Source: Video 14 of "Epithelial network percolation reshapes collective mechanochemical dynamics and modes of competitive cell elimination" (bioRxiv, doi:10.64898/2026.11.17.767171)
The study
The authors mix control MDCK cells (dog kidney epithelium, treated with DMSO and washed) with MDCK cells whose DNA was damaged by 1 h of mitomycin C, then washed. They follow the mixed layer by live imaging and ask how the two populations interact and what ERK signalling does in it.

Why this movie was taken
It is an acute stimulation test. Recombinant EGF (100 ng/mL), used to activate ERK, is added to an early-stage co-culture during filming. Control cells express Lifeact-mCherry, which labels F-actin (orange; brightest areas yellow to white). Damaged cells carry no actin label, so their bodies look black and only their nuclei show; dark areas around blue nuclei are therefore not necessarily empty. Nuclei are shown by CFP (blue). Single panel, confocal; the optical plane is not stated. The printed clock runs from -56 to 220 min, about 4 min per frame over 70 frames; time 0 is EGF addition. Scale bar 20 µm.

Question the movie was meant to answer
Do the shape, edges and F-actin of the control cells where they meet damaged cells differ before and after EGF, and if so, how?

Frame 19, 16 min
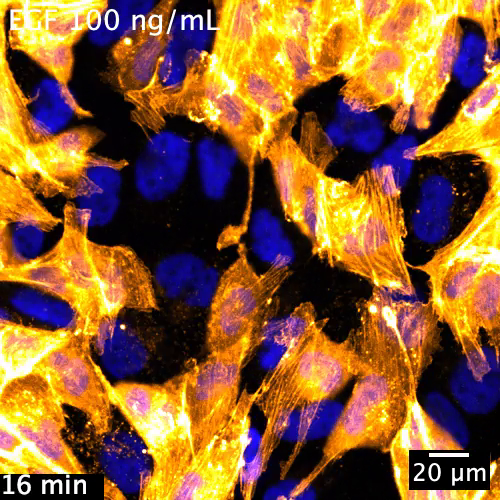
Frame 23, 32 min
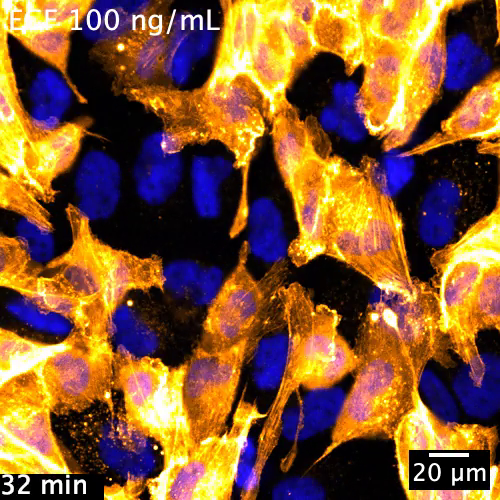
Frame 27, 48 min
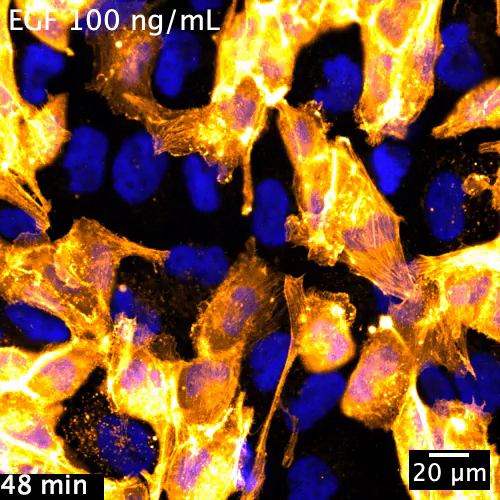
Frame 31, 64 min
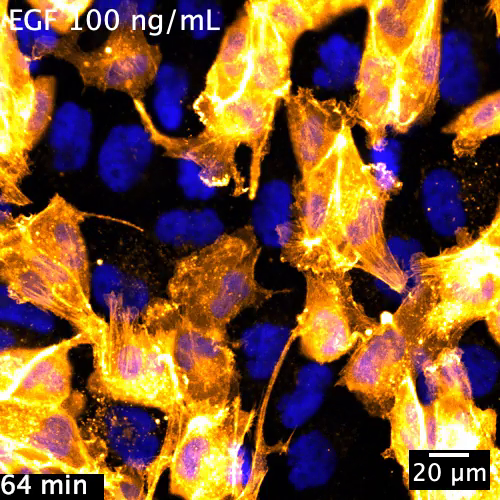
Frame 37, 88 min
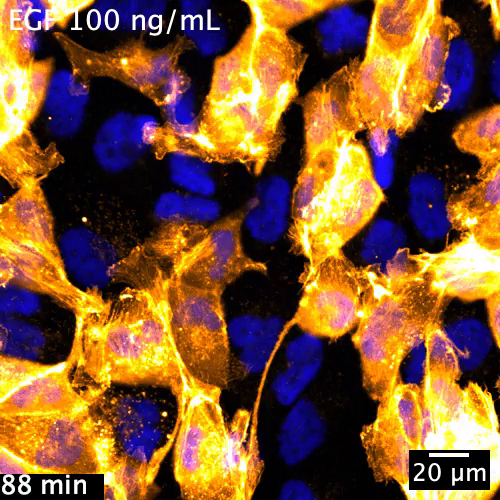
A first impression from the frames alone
Thick actin cables in the central island dissolve after EGF, then rebuild and overshoot. Seen: the central island keeps a thick, straight bundle throughout the hour before EGF and still at 20 min. At 28-36 min it breaks into puncta and a thin line. By 44-48 min it is continuous again, and by 76-100 min it is a broad, nearly saturated band as the cell compacts. The upper island also builds a bright arc-shaped cable at about 44-64 min. The notes record the loss of fibres but not the rebound. Known from other work: EGFR signalling can shift actin from bundles to branched networks, and bath EGF can give a transient ERK pulse. Inference: a transient EGFR/ERK or Rac phase may relax junctional tension, followed by a RhoA-myosin rebound. That would make the response two-phase (disassembly, then hypercontraction) rather than one move toward protrusion. Cell thickening on compaction could also raise the signal.

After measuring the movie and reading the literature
One actin cable fades, then returns after EGF
After EGF, the bright actin cable between one pair of control cells thins for about 15 minutes and then comes back, but only one other of the six cables traced did the same and two grew stronger meanwhile, so this looks like local remodelling and not a two-phase response of the culture; whether EGF caused it was not tested.

What could not be tested comes first: there is no vehicle movie, no second EGF movie, no z-stack and no myosin or ERK readout for this field. Cause and mechanism are therefore open.

The central pair of control cells shares a thick, straight actin cable throughout the hour before EGF. Traced in recovered display units, it reads 512-607 before and at EGF, 613 at 8 min, 456-465 at 28-36 min, 556 at 48 min and 602 at 80 min; its width falls from 5-7 to 3 pixels and comes back. The dip lies outside the pre-EGF range, and nuclear edges do not blur with it. The first reader saw something real.

Three parts of the description fail. The cable thins and beads but stays traceable, with at most 6% of its path at background level during the dip. The fall begins at about 12-16 min. The overshoot is not established: late intensity does not exceed that at -4 to 8 min, the display is clipped, and surrounding signal rises, so contrast ends lower. The bright band at 76-100 min belongs to a retracting, compacting cell.

A two-phase response of relaxation and hypercontraction predicts that other contacts follow. Of six traced, two dip and rebound (the central one and B), two strengthen during those minutes (A and C, in the same island as B), one shows no dip at 28 min and one declines irregularly with a partial return. The field's thick-bundle index does not dip, although saturated signal per labelled area falls by about 5% at 28 min. Flow-tracked bundle points rarely dip and rebound (0-7% per start after EGF, 2% from frame 17), but the tracker's positive control was weak, and dips after EGF (0.09-0.35) overlap the movie's own pre-EGF values (0.03-0.17), so I do not claim that EGF raised turnover. In the TPA movie contacts stay thick to about 40 min, then turn into ruffled edges.

I conclude, at about 65%, that individual contacts remodel locally and out of step. Seen: ruffles at both ends of the central cable as it thins, and retraction of one cell as it thickens again. Inferred: that these changes drive it. A local change in cell height remains possible (15%).

The paper uses this movie for before/after stills of lamellipodia and EpiArms (Fig. S6D'); I found no report of contact actin over time. The nearest paper opened shows HGF lowering junctional F-actin and tension in Caco-2 over 16 h (PMC5629210). What is left as new is the time course of two contacts in one movie. The useful test is many contacts, with z-stacks, vehicle, and ROCK or MEK inhibitor.

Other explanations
1. Transient EGFR/ERK or Rac relaxation, then RhoA-myosin hypercontraction (the first reader's idea), about 10%.
For: timing after EGF; 2 of 6 contacts share the minimum.
Against: 2 of 6 strengthen in the same minutes; no ridge-index dip; no overshoot. Mechanism untested.

2. Cell height, shape or optical-plane change as the sole cause, about 15%; a likely contributor to the late brightening.
For: late flank signal rises with compaction; the plane of this movie is not stated.
Against: flanks stay near 270-280 during the dip and nuclear edges do not blur. The nuclear measure uses damaged-cell nuclei in dark areas, so it excludes a global focus shift but not a local change in height.

3. Other causes, including simple sliding or replacement of the contact between differently traced segments, about 10%. Endpoints were hand placed.

Not separable from the best explanation: remodelling that would have happened without EGF. For: the pre-EGF cable already moved between 512 and 607, and pre-EGF tracked dips reach 0.17. Against: 456 is outside that range, and tracked dip-rebound is 0-1% in untreated Video 10.

4. Bleaching, global display scaling, spliced or repeated frames: no sign.

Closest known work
Nearest that I opened: PMC5629210 (by keyword). HGF lowers junctional tension, myosin IIA and F-actin at the zonula adherens in confluent Caco-2 through cortactin-SRGAP1. Same: a growth factor reduces junctional F-actin. Differs: HGF for 16 h; no rebound in the passages read. Left as new: only the time course of two hand-traced contacts in one EGF movie.
PMC2685374 (opened by keyword): PKC activators break junctions through ROCK-II and myosin II in HPAF-II, insensitive to ERK1/2 blockade; relevant to the TPA movie.
PMC8548211 (opened by keyword): bath EGF gives transient ERK activation in MDCK cells lacking EGFR ligands; ERK only, no contact actin.
PMC10173786 (opened by keyword): MDCK junctions contain dynamic Arp2/3-dependent lamellipodia-like folds; no EGF test in the passages read.
PMC13290391 (abstract only): HB-EGF raises forces in an epithelial monolayer.
PMC13137838 (abstract only): reversible actomyosin-relaxed intermediate state in HUVEC.
Mangold 2011 (HGF acutely perturbs actin anchorage at the zonula adherens): reference title in a check, not read.
EGF ruffling followed by rounding or retraction: from memory, a lead and not a test.

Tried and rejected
- Field-wide thick-ridge index as a test of a synchronous dip: no dip. Its sensitivity to one cable was not tested.
- Saturated-red per orange area: a 5% dip at 28 min, which goes slightly against my reading.
- Flow tracking as a null: weak. Its positive control, the central cable, gave only 2 seeds, 1 scored as dip and rebound. Low percentages mean 'not widespread', not 'absent'. Dips after EGF overlap this movie's pre-EGF starts (0.09-0.35 against 0.03-0.17), so a rise caused by EGF is not shown.
- Isolated versus island contacts as an explanation: rejected, B shares the island of A and C.
- Global focus loss, bleaching, repeated frames: no sign.
- Overshoot could not be measured truly: clipped display, ordinal LUT inversion.
- The 2-of-6 count is indicative: contacts chosen by eye, some short or thick, few pre-EGF frames.
- Video 10 has a grey LUT; compared by within-movie percentile only.

